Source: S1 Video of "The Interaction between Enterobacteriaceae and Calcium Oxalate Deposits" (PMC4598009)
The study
The authors look for bacteria in children's kidney stones, and use crystals in culture and a mouse model to study how uropathogenic Escherichia coli (UPEC) and calcium oxalate (CaOx) relate to each other.

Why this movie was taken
It belongs to the in vitro part, in which laboratory-made CaOx crystals are incubated with UPEC in Luria broth. The bacteria carry GFP (green); the crystals are unlabelled and are seen in the grey transmitted-light image. Two crystal forms are present: CaOx monohydrate, described as dumbbell shaped, and CaOx dihydrate, described as tetragonal di-pyramids. The paper does not say what the many small round objects are. Single panel, 20X magnification, 20 °C according to the caption. The clock at top right runs from 0:00 to 12:15, read here as hours:minutes, which over 50 frames gives about 15 min per frame. No scale bar is visible in the first and last frames.

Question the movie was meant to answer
How is the green bacterial signal distributed relative to the crystals over time, and does this differ between crystal forms?

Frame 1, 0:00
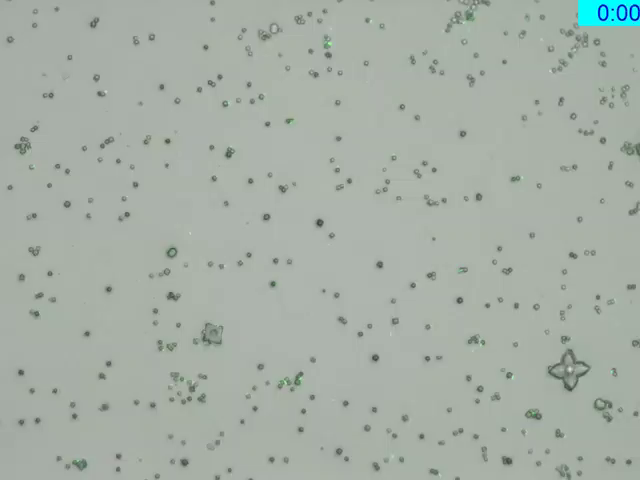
Uropathogenic E. coli share a nutrient broth with calcium oxalate, the main mineral of most kidney stones. The bacteria are living rods, able to swim, adhere and divide, and their GFP reports where they accumulate. The crystals are lifeless mineral, but their charged faces can bind proteins and cells. In the urinary tract, UPEC use fimbriae to grip epithelium; similar adhesins, or simple electrostatic attraction, could probably hold them on crystal too. The experiment asks whether bacteria gather on crystals as they multiply, and whether monohydrate and dihydrate differ. At 20 °C another E. coli strain doubles in about 1.3 hours in rich broth [PMC4057180], so 12 hours could allow up to about nine generations if food lasts.

The culture now looks like an early, sparse population: GFP is limited to scattered specks, many beside small clumped bodies and few in open broth. Those bodies may be small crystals, some looking squarish, but their identity is unconfirmed. The large four-pointed crystal is probably dihydrate, which is known to form crosses with four sharp branches [PMC5543119], and so is the square one with pointed corners; neither carries a clear bacterial coat. Two larger rounded bodies, one above and left of the square crystal and one below and right of the four-pointed one, are the best candidates for monohydrate dumbbells. Bacteria are already near some particles, but one frame cannot separate adhesion from settling together or chance contact.

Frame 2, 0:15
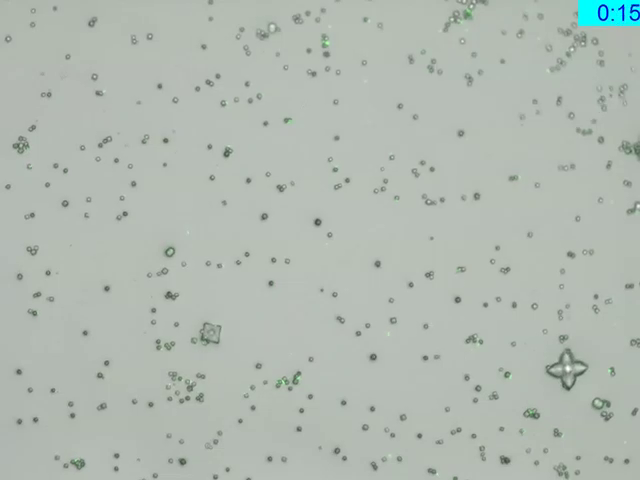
The bacteria mostly hold their positions over these 15 minutes, which makes passing contact a weaker explanation for their closeness to the particles. GFP persists beside the same small bodies and within the same compact clusters, including the one below the four-pointed crystal, while the particles keep their arrangement. A freely swimming E. coli could cross this field many times in that interval, so these cells are probably attached, trapped between particles or settled without swimming. Adhesion and shared settling remain hard to separate, and one bacterium could have replaced another between frames.

Population growth is not evident. At 20 °C, 15 minutes is probably much less than one division cycle even in rich broth, and the slightly stronger GFP at a few clusters is too small to separate from the brighter image. The two probable dihydrate crystals still lack a clear bacterial coat and show no obvious growth or dissolution, so large mineral faces have not yet attracted a visible population.

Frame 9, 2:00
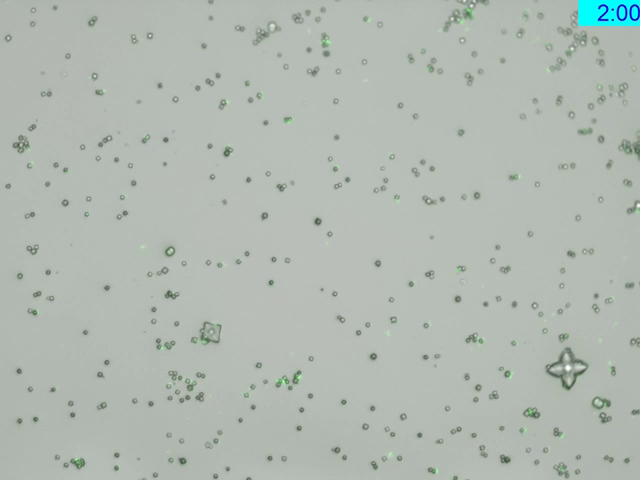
The bacteria become more evident on the particles they already touch, and they hold on there. Bodies with clear GFP rise from about 8 of 290 at 0:15 to about 35 at 2:00, but most of these already had a faint signal at 0:15. Brightening of resident cells therefore explains much of the gain, with arrival at only a few new sites. One isolated body between the square crystal and the field centre lacks GFP at 0:15, shows it by about 1:00 and keeps it to 2:00; it could be an arrival, although it may have carried some at 0:00.

Most particle-bound specks stay in place: about 85% of those seen at 0:45 are still there at 2:00. The few bacteria on open ground are not clearly less firmly held. One speck above the square crystal is gone from its place by 2:00, yet another, below the particles near the top edge, stays put from 0:15 to 2:00. Settled cells can thus hold to the chamber floor as well as to particles. The older clusters gain little signal, although E. coli in rich broth at 20 °C could divide about once in this time [PMC4057180], so these cells may be lagging or losing daughters.

The square crystal has GFP where small bodies touch its lower edge and, faintly, on its upper edge. The four-pointed crystal has at most a faint spot at its lower tip, and the two rounded bodies lack a clear coat. The two rounded bodies look two-lobed, as dumbbells would, but no difference between crystal forms is apparent.

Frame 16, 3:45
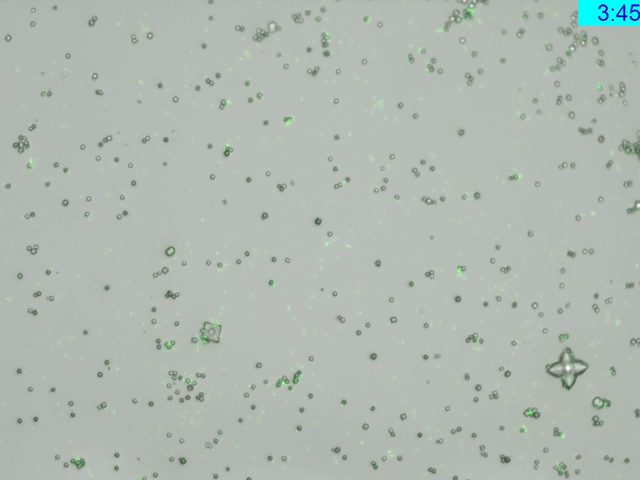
The bacterial population is now expanding into the open ground, although most GFP is still beside particles. Cells there increase only slowly from 2:00 to about 3:00, then quickly: by 3:30 to 3:45, faint GFP specks and short streaks are scattered through particle-free areas, including loose groups near the field centre and above it. GFP in open ground rises about ninefold over this interval, while the field as a whole gains less than twofold. Division alone, at about 1.3 hours per doubling in rich broth at 20 °C [PMC4057180], can account for the total but not for the local rise. Cells are therefore probably also arriving from the liquid above, or daughters are leaving occupied particles. The free cells are mobile or only loosely settled: from 3:00 to 3:45 about a quarter of open-ground specks stay in place over 15 minutes, against about 80% beside particles.

Bacteria at particles remain, and a few sites brighten, such as the small pair above and left of the four-pointed crystal, which suggests local division or recruitment. Other sites dim, so attachment looks reversible. The square crystal keeps GFP at its lower and upper edges, while the four-pointed one and the two rounded bodies still have no clear coat. Particles thus retain cells better than the open floor at this stage, by adhesion or trapping, even as new cells appear away from them.

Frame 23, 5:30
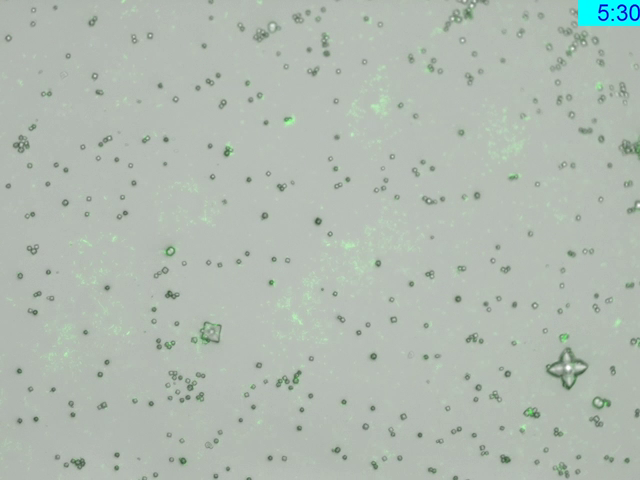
The bacteria are building loose communities on particle-free ground, most likely microcolonies on the chamber floor. The small groups seen at 3:45 near the field centre and above it persist and widen. By 5:15 the central patches nearly merge, and others have formed left of the square crystal. Whole-field GFP doubles about every 1.2 to 1.6 hours, close to the 1.3 hours known for E. coli in rich broth at 20 °C [PMC4057180], so division can explain the overall expansion without a warmer sample. Some local rises are faster: the patch up and left of the four-pointed crystal, near the top right of the field, gains about fivefold between 4:30 and 5:15, so recruitment or settling from the liquid probably adds cells there. The cells are also becoming less mobile: about a third of open-ground specks hold their place over 15 minutes near 4:00, and about half by 5:00.

Particles are not driving this expansion. About 40% of the GFP signal now lies on open ground, against about 9% at 3:45. The small pair above and left of the four-pointed crystal loses about half its signal after 4:00, probably by detachment, while GFP at the square crystal's lower edge persists and some other sites brighten. The four-pointed crystal has at most a faint GFP rim, and the rounded body above and left of the square crystal begins to gain one.

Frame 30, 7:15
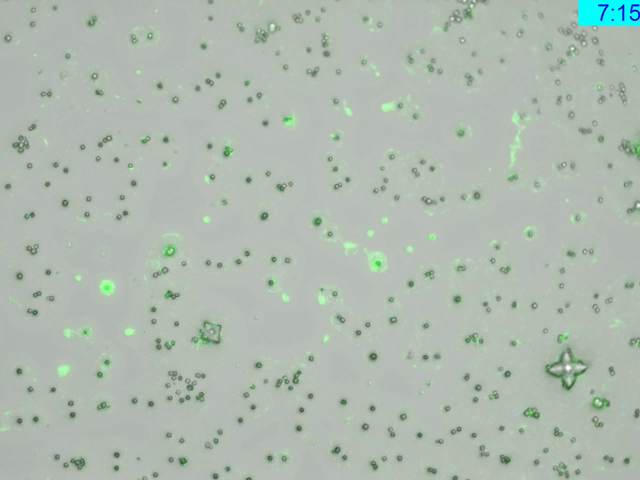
The bacteria have stopped spreading and are being gathered into compact aggregates. The loose communities persist until about 6:00, begin to pull together by 6:30 and collapse mostly by 7:00, leaving cleared ground between dense clumps. Whole-field GFP climbs until 6:30 and then changes by only about 5% to 7:15, so this is redistribution of existing cells, not division. The microcolonies were therefore weakly held, not firmly anchored.

The unlabelled image shows what accompanies the collapse. Small darker zones with sharp, curved edges open on particle-free ground by 6:30, widen by 6:45 and join into a network by 7:15, leaving rounded lighter margins around particles and bacterial clumps. The bacteria end up inside these margins. The simplest reading is a thin liquid film breaking up, whose receding edges sweep loose cells inward; evaporation is the probable cause. Active clustering through adhesins could add to this but would not by itself produce such edges.

Some aggregates centre on particles: bacteria close into a disc around one small body left of the square crystal by 6:45, and around another near the field centre by 7:00. Others form without a visible particle, so specific binding to mineral is not required. The two-lobed body above and left of the square crystal, a possible monohydrate dumbbell, gains a clear coat from 7:00 to 7:15, and its counterpart below and right of the four-pointed crystal brightens. The four-pointed crystal has only a thin rim.

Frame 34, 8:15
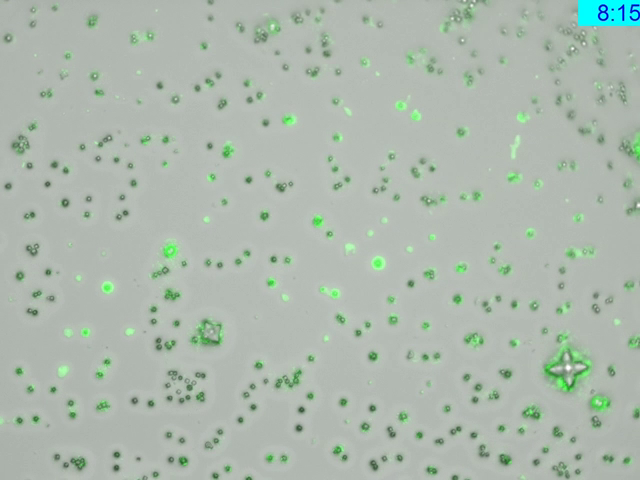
The bacteria are being drawn onto the mineral itself, and the four-pointed crystal, which had only a thin GFP rim, now carries a dense coat. Around it, faint GFP gathers as a wide halo by 7:45, then tightens and brightens through 8:15, filling the notches between its arms. Its GFP nearly triples in this hour, against less than a doubling expected from division at 20 °C, while the whole field gains only about a fifth. Cells are therefore being concentrated from the surroundings. The small bodies follow the same course across the field: about one in six was clearly labelled at 7:15, and about two in three are by 8:15. The square crystal gains a milder coat, and loose rings around many small bodies close onto them.

The lighter margins in the unlabelled image shrink at the same time, from joined islands to narrow rims around each particle. This supports the receding-film explanation: liquid held longest against tall crystals and in their corners would carry cells there last. Swimming toward the crystal and adhesin binding remain possible. Particle-free clumps become slightly fainter, while the strand of bacteria above the four-pointed crystal breaks, its ends rounding up at nearby bodies.

The two-lobed bodies, possibly monohydrate, gain coats over the same period as the probable dihydrate crystals, the one near the square crystal earlier than the four-pointed one. Position in the retreating film could explain that order as well as crystal form could.

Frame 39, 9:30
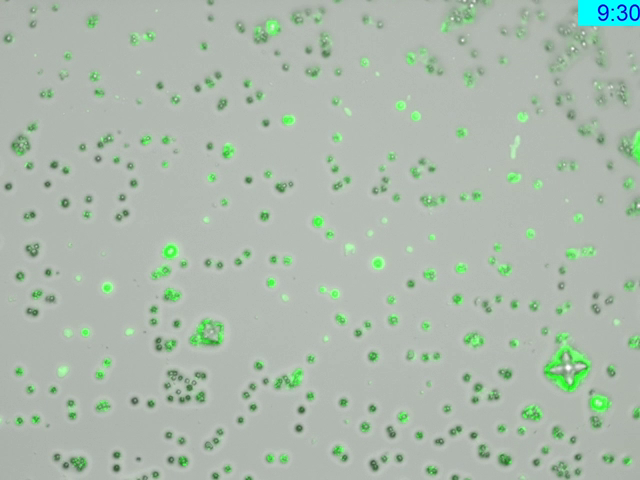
The bacteria have stopped relocating and are now filling the pockets they already hold. The last faint halo around the four-pointed crystal is drawn in by about 8:45. GFP then intensifies steadily between its arms, while the square crystal, its attached small bodies, the two-lobed bodies and most other particles also brighten. Even the weakest third of the small bodies gain by more than half, though they remain much dimmer than the rest. The cleared ground is not recolonised, so there is little sign of dispersal.

Slow division of trapped cells could explain this gain, since whole-field GFP rises only about 40% in 75 minutes, slower than the doubling known in rich broth at 20 °C [PMC4057180]. Tighter packing, or more GFP per cell as better oxygen access lets its chromophore mature, could contribute. Particle-free clumps do not brighten and some fade slightly, which argues against a purely optical change across the field and suggests that particles probably retain the moisture and nutrients cells need.

The coat on the four-pointed crystal ends in nearly straight edges joining the arm tips, as a meniscus pinned to those tips would. This favours liquid confinement over specific binding to mineral faces, though adhesion may also help. The possible monohydrate dumbbells brighten alongside the dihydrate crystals, so no preference is evident.

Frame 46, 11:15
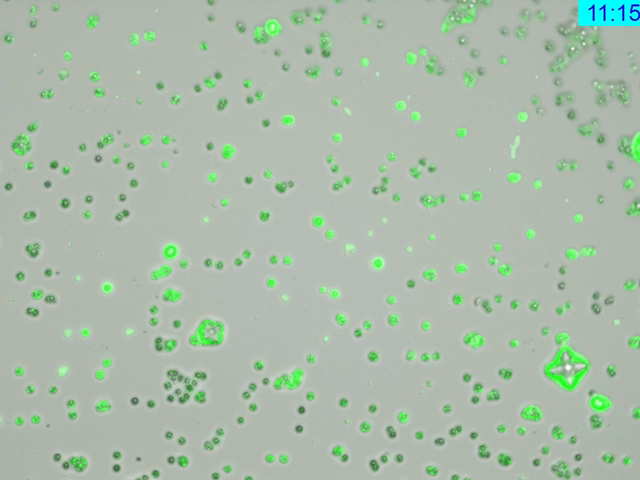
The bacteria are still filling the pockets they occupy, without moving to new ground, but the gain is slowing. Whole-field GFP rises about 10% by 10:00 and only slightly thereafter, far slower than free growth at 20 °C. Patchy clusters become nearly continuous, smooth-edged masses along the square crystal's lower left side, in the particle cluster to its right, and around many small bodies. Because the clear ground stays empty and no new halos converge, local growth of trapped cells is more likely than recruitment. Continued GFP maturation, or a change in the liquid around the cells, could also contribute.

The heavily loaded sites are near a ceiling while the weaker ones catch up. The coat on the four-pointed crystal gains little after 10:00 and the two-lobed bodies level off or fade slightly, although their brightest parts are close to the display limit. The weakest third of the small bodies gain roughly half, including those in the group below the square crystal, so they too hold bacteria or receive more GFP signal. They remain dimmer, and the starting number of trapped cells probably matters.

Growth, if it is occurring, remains confined. The coat on the four-pointed crystal does not bulge past its arm tips, and its edges look slightly drawn in between them, again as a pinned meniscus would. The pale particle-free clumps hardly change, as expected if they lack moisture or nutrients.

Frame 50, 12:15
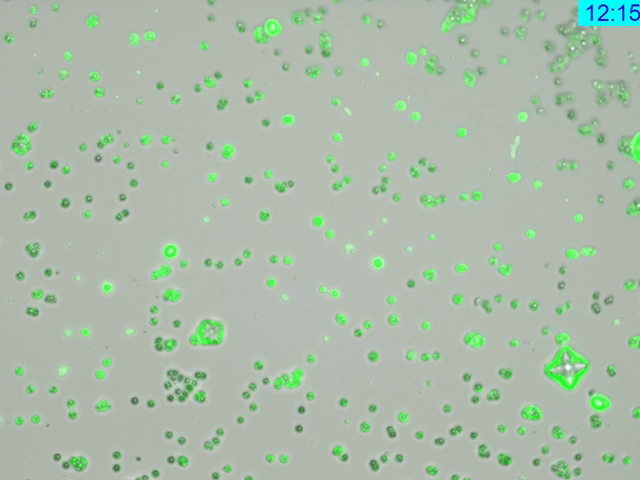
The bacteria have reached a standstill in position, though not quite in signal. No cluster visibly spreads, merges or disperses over this hour, and the cleared ground stays empty. Whole-field GFP rises only about 5%. The four-pointed crystal, the square crystal and the two-lobed bodies do not brighten further, although the brightest coats are partly at the display limit. The weakest third of the small bodies still gain about a fifth, including the group below the square crystal, so the filling has not ended everywhere.

The densest pockets have probably run short of space, nutrients or water, while sparsely loaded ones still have room or keep maturing GFP. GFP is stable and can persist in cells that no longer divide, so the lasting signal does not show that they are still growing, or even alive.

The four-pointed crystal keeps its coat within its arm tips. The final pattern was set mainly by the abrupt gathering between about 6:30 and 8:45, as the liquid film appears to have broken up and withdrawn to the particles; about a third of the final GFP was added later within those sites. Capillary confinement remains the likeliest cause, and specific adhesion is unproven. Probable dihydrate crystals and the possible monohydrate dumbbells all end heavily coated, so this field shows no clear preference, but with so few examples and no proof of their identity it cannot exclude one.

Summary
UPEC are living, GFP-labelled cells that can divide, move and adhere; the CaOx crystals are lifeless surfaces that can hold cells and liquid. At 0:00 the bacteria are sparse, often beside small unidentified bodies, and by 2:00 more of these show clear GFP, largely because faint sites brighten. From about 3:30 they spread over open ground, and by 5:15 they form loose communities there. Whole-field GFP then doubles about every 1.2 to 1.6 hours, as E. coli in rich broth at 20 °C would [PMC4057180], with settling or recruitment adding cells locally. Between 6:30 and 7:15 these communities collapse into compact clumps and discs, some around particles, while total GFP barely changes, so cells were redistributed. Sharp-edged cleared zones open and join in the unlabelled image at the same time, most simply a thin liquid film breaking up. From 7:30 to 8:45 bacteria close onto the particles and fill the notches of the four-pointed crystal, until then marked by only a thin rim. Active aggregation or adhesion could contribute. GFP then rises within occupied sites, mostly before 10:00, consistent with confined growth or GFP maturation. The densest coats level off, weaker sites still gain slowly at 12:15, and no dispersal is visible.

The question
The movie answers this partly. Bacterial GFP begins mostly near small bodies (0:00, 2:00), spreads until about 40% of it lies on open ground (3:45 to 5:30), and ends almost entirely on and around particles, including both large crystals (9:30, 12:15). Association with particles is therefore high, falls, then rises again. Many small bodies stay dimmer than the rest, and some clumps have no visible particle. The movie does not show why bacteria gather there, because capillary confinement would give a similar pattern and no non-mineral particles serve as a control. On crystal form it gives only a hint: the two large crystals are probably dihydrate, two clearly two-lobed bodies may be monohydrate dumbbells, and all become coated from about 7:00 to 9:30. No clear preference appears, but identities are unconfirmed and the examples are few.

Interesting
1. The bacteria collapse abruptly across the field (6:30 to 8:45) as cleared zones with curved edges open and spread, and their coat ends at the crystal's arm tips. A retreating film may concentrate bacteria on mineral without specific binding. I am fairly confident that a liquid edge is involved, less so that drying caused it. Repeat in a sealed, humidified or flow chamber, with glass particles, dead cells and fimbria-deficient mutants.

2. Bacteria on particles brighten from 8:45 to 11:15, while several particle-free clumps, including the strand above the four-pointed crystal, stay pale or fade. Particles may retain water and nutrients that keep cells growing or making GFP; on other drying surfaces, bacterial aggregates survive better in larger retained droplets [PMC6824842]. My confidence is low to moderate, since cell thickness and focus also affect signal. Test with viability dyes, confocal volume and a growth reporter.

3. Small bodies close together end with very different bacterial loads; those below the square crystal stay among the dimmer ones, though they still brighten slowly to 12:15. Founder number, local liquid supply or surface chemistry could explain this. The variation is clear, its cause unknown. Identify each body, including the two-lobed ones, by Raman spectroscopy, then relate its final GFP to composition, initial cell count and spacing.

